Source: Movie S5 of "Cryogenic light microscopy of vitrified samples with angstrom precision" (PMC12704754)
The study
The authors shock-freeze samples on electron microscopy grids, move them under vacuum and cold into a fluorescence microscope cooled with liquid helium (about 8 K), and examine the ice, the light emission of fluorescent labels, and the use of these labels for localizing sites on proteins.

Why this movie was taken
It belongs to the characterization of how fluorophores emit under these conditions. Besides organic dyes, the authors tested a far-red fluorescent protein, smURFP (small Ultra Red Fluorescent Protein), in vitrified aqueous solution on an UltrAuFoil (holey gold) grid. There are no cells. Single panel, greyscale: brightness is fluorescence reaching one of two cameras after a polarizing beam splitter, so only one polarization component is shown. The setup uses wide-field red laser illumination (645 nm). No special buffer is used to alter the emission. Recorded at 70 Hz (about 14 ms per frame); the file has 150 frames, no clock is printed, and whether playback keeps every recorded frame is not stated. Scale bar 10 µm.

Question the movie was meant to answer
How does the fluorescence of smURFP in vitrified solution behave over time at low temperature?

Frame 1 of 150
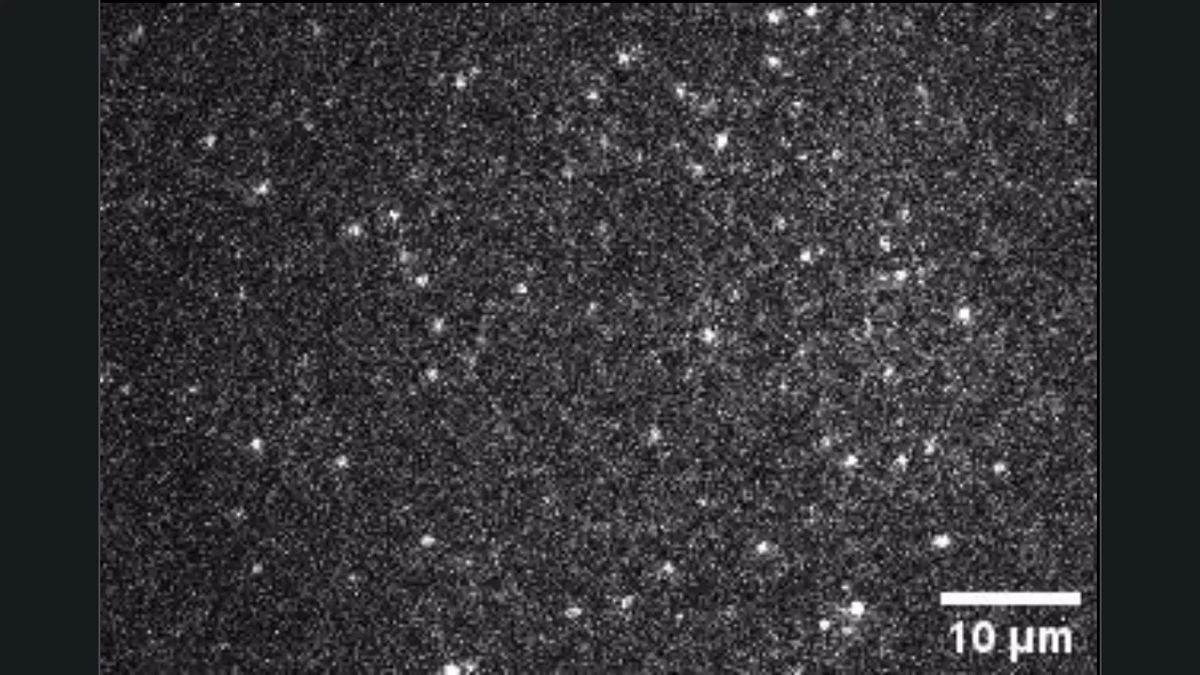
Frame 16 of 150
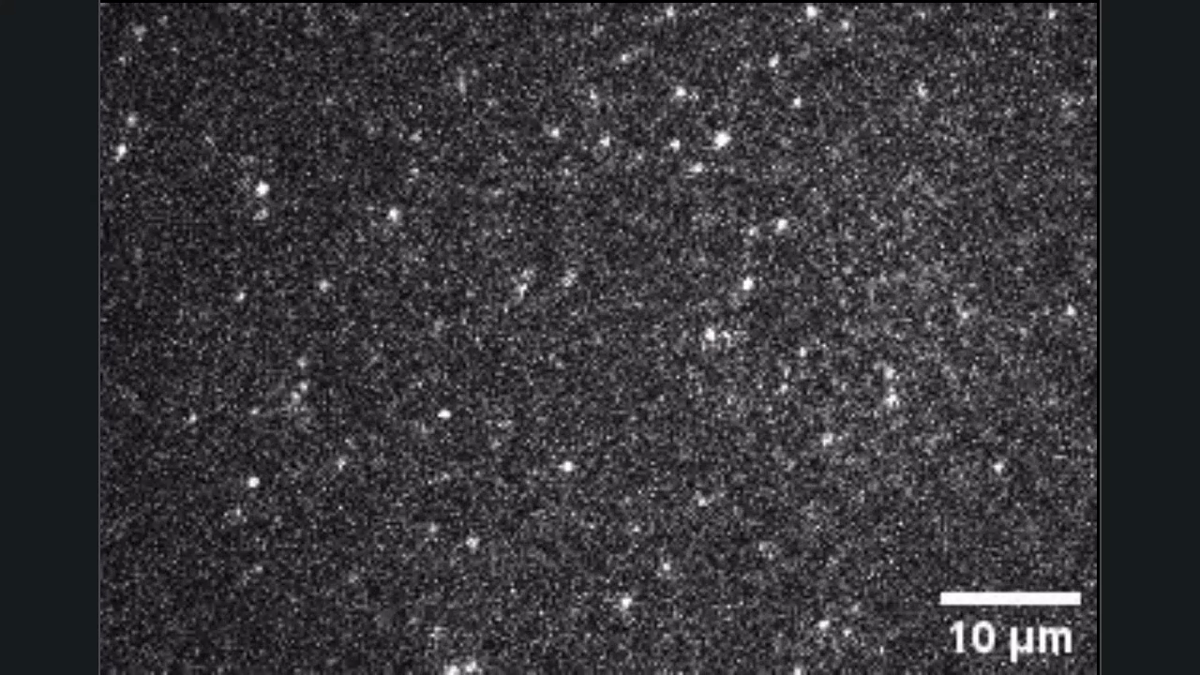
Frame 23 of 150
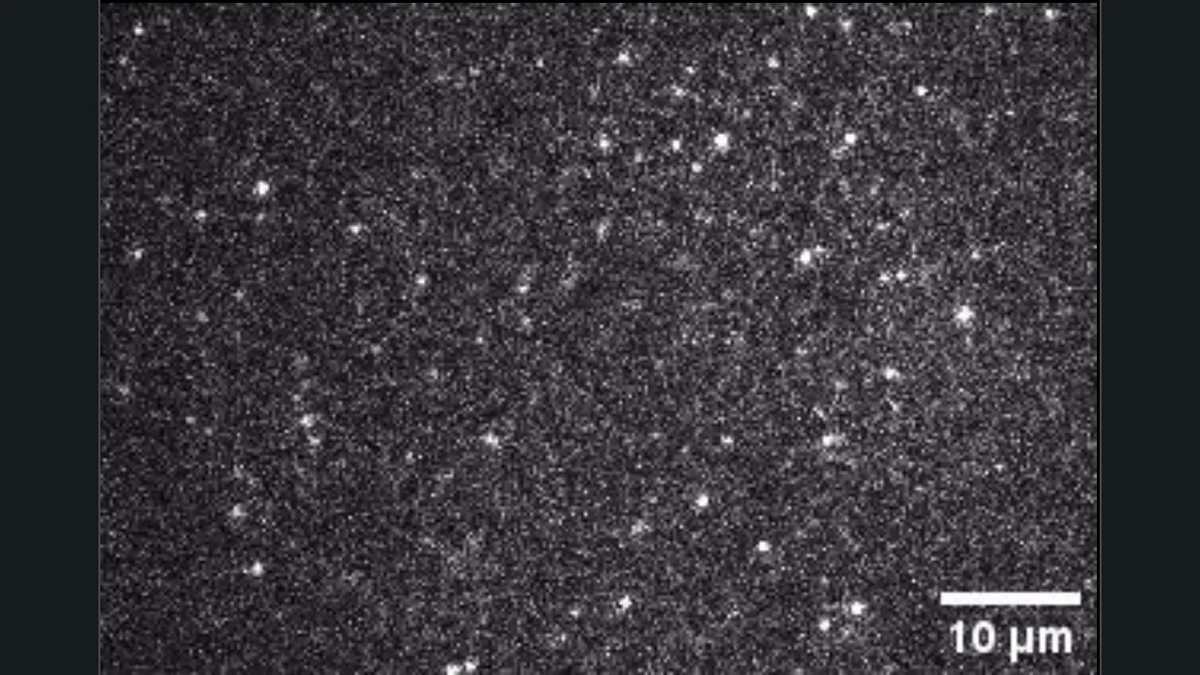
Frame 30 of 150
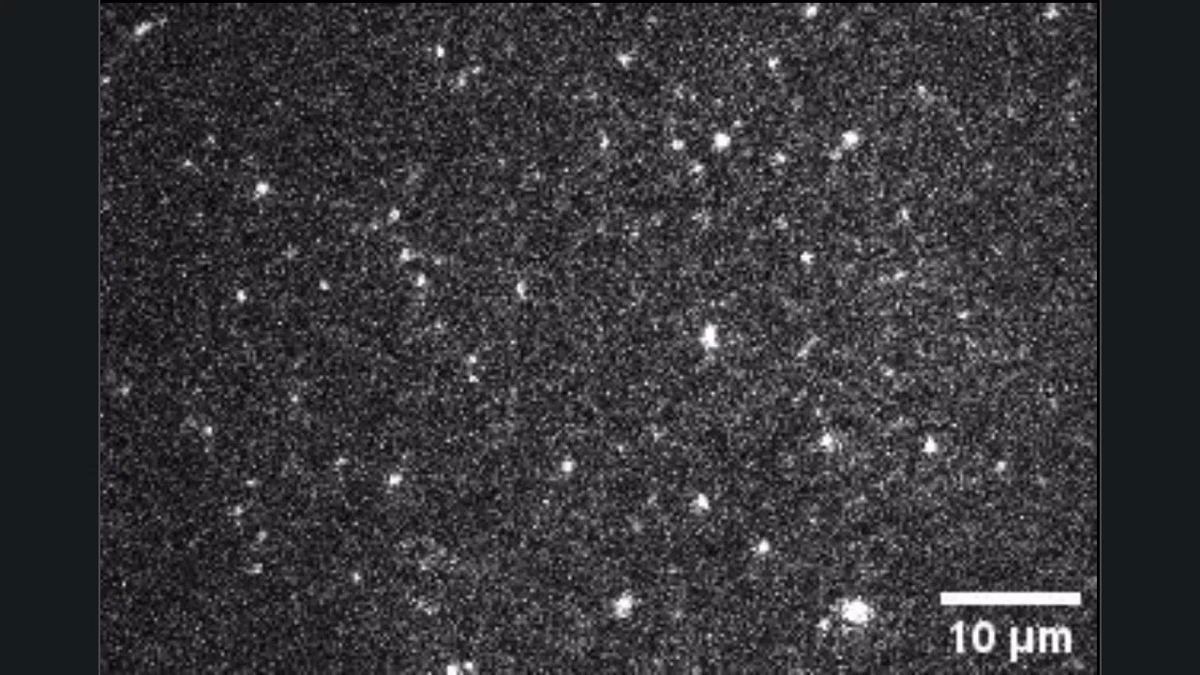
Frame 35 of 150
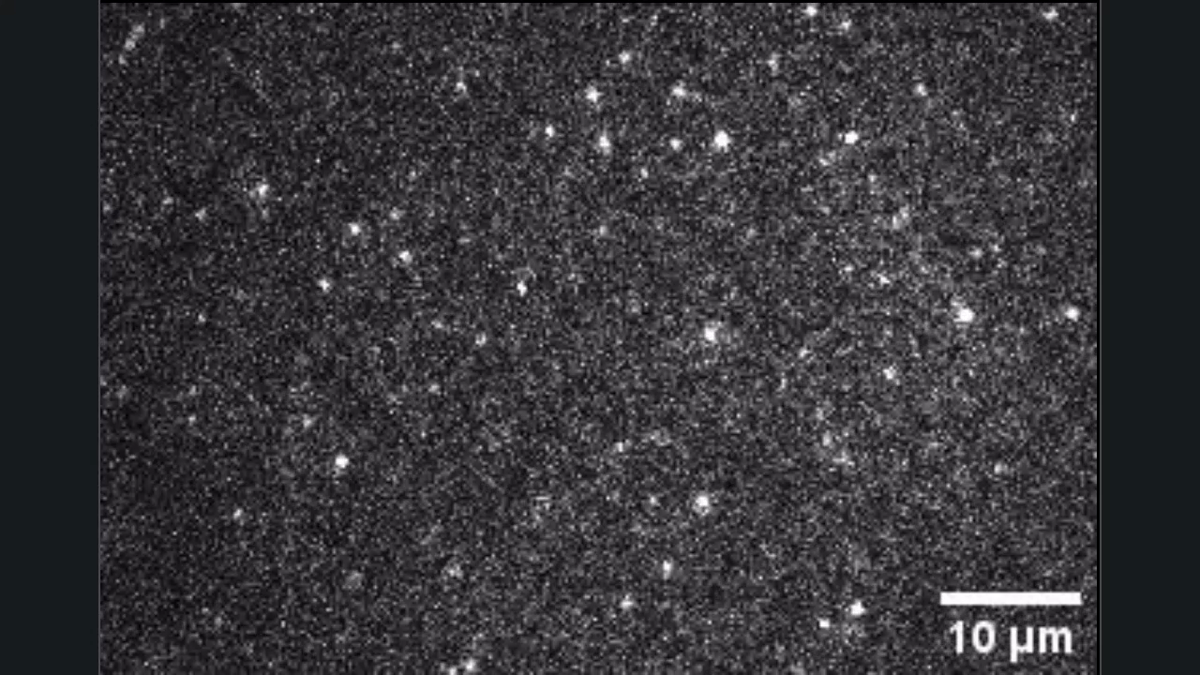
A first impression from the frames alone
The brightest smURFP site changes its blinking over time: one long dark period, then flicker, then continuous emission. Seen in frames: the site is bright at 5, dark or very faint from 9 to 22, swings between weak and very bright from 23 to 68 (weak at 35 and 43, dark for one exposure at 67), and is bright in every sheet frame from 69 to 150. With fixed random rates, such an ordered progression would be unlikely for one site, though this is only one site. Inference: the laser may convert the emitters or their surroundings. It could fill a nearby charge trap, move the chromophore into a more stable frozen conformation, or switch on more proteins in a cluster so that single losses no longer show. The notes describe the all-or-none losses and half levels but do not explain the later steadiness.

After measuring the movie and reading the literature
One bright protein spot stops flickering partway through
In a frozen film of far-red fluorescent protein, the brightest spot goes dark once for about 0.2 s (if no frames were dropped), flickers, then stays lit for the last 83 frames, but other spots change their habits at other times and in both directions, so this looks like ordinary irregular blinking and not a shared effect of the laser.

The brightest spot in this smURFP film does what the first reader described. It is bright but unsteady in frames 1-8, nearly dark in 9-22, swings between dim and bright in 23-68 with a total loss at frame 67, and then has no large dip to the end. The display clips its core, but the scarcely clipped flank shows the same sequence. There is no drift or repeated frame, and the neighbouring spot does not copy the losses.

Whether the order means anything is less clear. This site has the largest early-to-late fall in fluctuation of 172, and a fixed-rate model chosen after seeing the trace gives the sequence in 0.13% of runs. But a test of deep losses alone, run alike on 92 high-contrast sites, gives it p = 0.12 and rank 31. Partial dips make it stand out, and they are easiest to see at the brightest site. So one site calmed down; that its underlying rates changed is not established.

The rest of the film decides the laser reading. In the same test 19 of 92 sites do change at p<0.05, where about 9 would be expected at my measured false-positive rate, and 11 at p<0.01, where one is expected nominally. Of the 19, ten become more active in the sense of being on longer and nine less, at frames from 36 to 120. Pooled switching at 91 other sites is 0.205 per frame before frame 68 and 0.218 after. That is wandering activity without a shared direction. Two results lean the other way. Among abrupt changes in fluctuation, calmer-later sites outnumber calmer-earlier ones, 4 to 2 here and 15 to 6 in four dye movies. And my pooled test would detect a calming of a fifth of the sites only 24% of the time. A rare local conversion therefore survives.

The source paper plots a smURFP trace that alternates active blocks and about nine minutes of silence, and blames varied local environments. An earlier paper reports on and off times of seconds to minutes for dyes at 4 K, so about 1.2 s of steadiness is short by that measure. Loss of all light in one exposure could come from one pigment quenching a coupled group, as in phycobilisomes, whose pigment family smURFP descends from. That mechanism is untested here, and a single very bright emitter fits too.

Verdict: a real sequence at one site, best read as ordinary irregular blinking. Laser conversion is not supported. A shuttered control, longer smURFP recordings, and lifetime or antibunching data are missing.

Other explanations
1. Coupled cluster (a physical identity compatible with the main explanation, about 45%): energy transfer lets one dark pigment quench the rest. For: levels near 0, 400 and 900; whole spot lost for one frame at 67; a single light-induced dark pigment quenches phycobilisomes, and smURFP derives from allophycocyanin. Against: the bright and dim spot shapes are compatible with one clipped source; no lifetime data.
2. Local light-driven conversion (trap filled, chromophore moved to a steadier conformation), about 12%. For: rank 1 of 172; calmer-later changes somewhat more frequent. Against: 10 against 9 directions among 19 changing sites; scattered change frames. My population test has 24% power for a change in 20% of sites, so a rare or unsynchronised conversion is not excluded.
3. More proteins switching on, about 5%. For: mean bright level rises. Against: frame 36 (1057) already reaches late levels; early-high and late-high mean images are alike; independent emitters do not explain the total loss at 67.
4. Contaminant instead of smURFP, about 5%; no spectra, unusually bright.
5. Clipping, focus or drift artefact, about 3%; flank, drift and neighbour speak against it.

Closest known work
Nearest: PMC12704754 (opened; source): same protein and conditions, smURFP trace with long changes of activity. It shows long silence; left as new is only one site with an 83-frame steady bright stretch after flicker.
PMC9142145 (opened): organic dyes at about 4 K, 14 ms frames, 'exceptionally slow' blinking with on/off times of seconds to minutes. Same: a steady stretch of about 1.2 s is ordinary there. Differs: dyes on PCNA, not smURFP.
PMC11006782 (opened): single phycobilisomes switch between bright and quenched states under light, one dark pigment quenching the complex. Differs: native antenna complex, not a frozen smURFP film; switching grows with light intensity.
PMC3497283 (opened): review; power-law blinking is consistent with rates evolving in time, also reported for fluorescent proteins.
PMC10338489 (opened): smURFP dimer, single-molecule photon counts; no blinking time course or cryogenic data in the passages read.
PMC6362030 (opened): seven GFP-type proteins switch reversibly at 77 K.
PMC6414729, PMC4604464: search results only, not opened.

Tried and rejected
First aperture fell on the neighbour (824,625); kept as a control. An r<=8 px aperture is saturated and exaggerates steadiness; replaced by r<=18 and the flank. Switch counts on 181 sites are inflated by noise; redone on 91 high-contrast sites. The larger bright-state spot and 1-2 px centroid shift seemed to prove several emitters; flanks are roughly proportional in most directions, so clipping suffices. My first report leaned on the 0.13% model to say this site's rates vary; the bootstrap gives p 0.12, so that is withdrawn. The bootstrap itself gave 4 false positives in 40, so 19 of 92 should be compared with about 9, not 4.6.

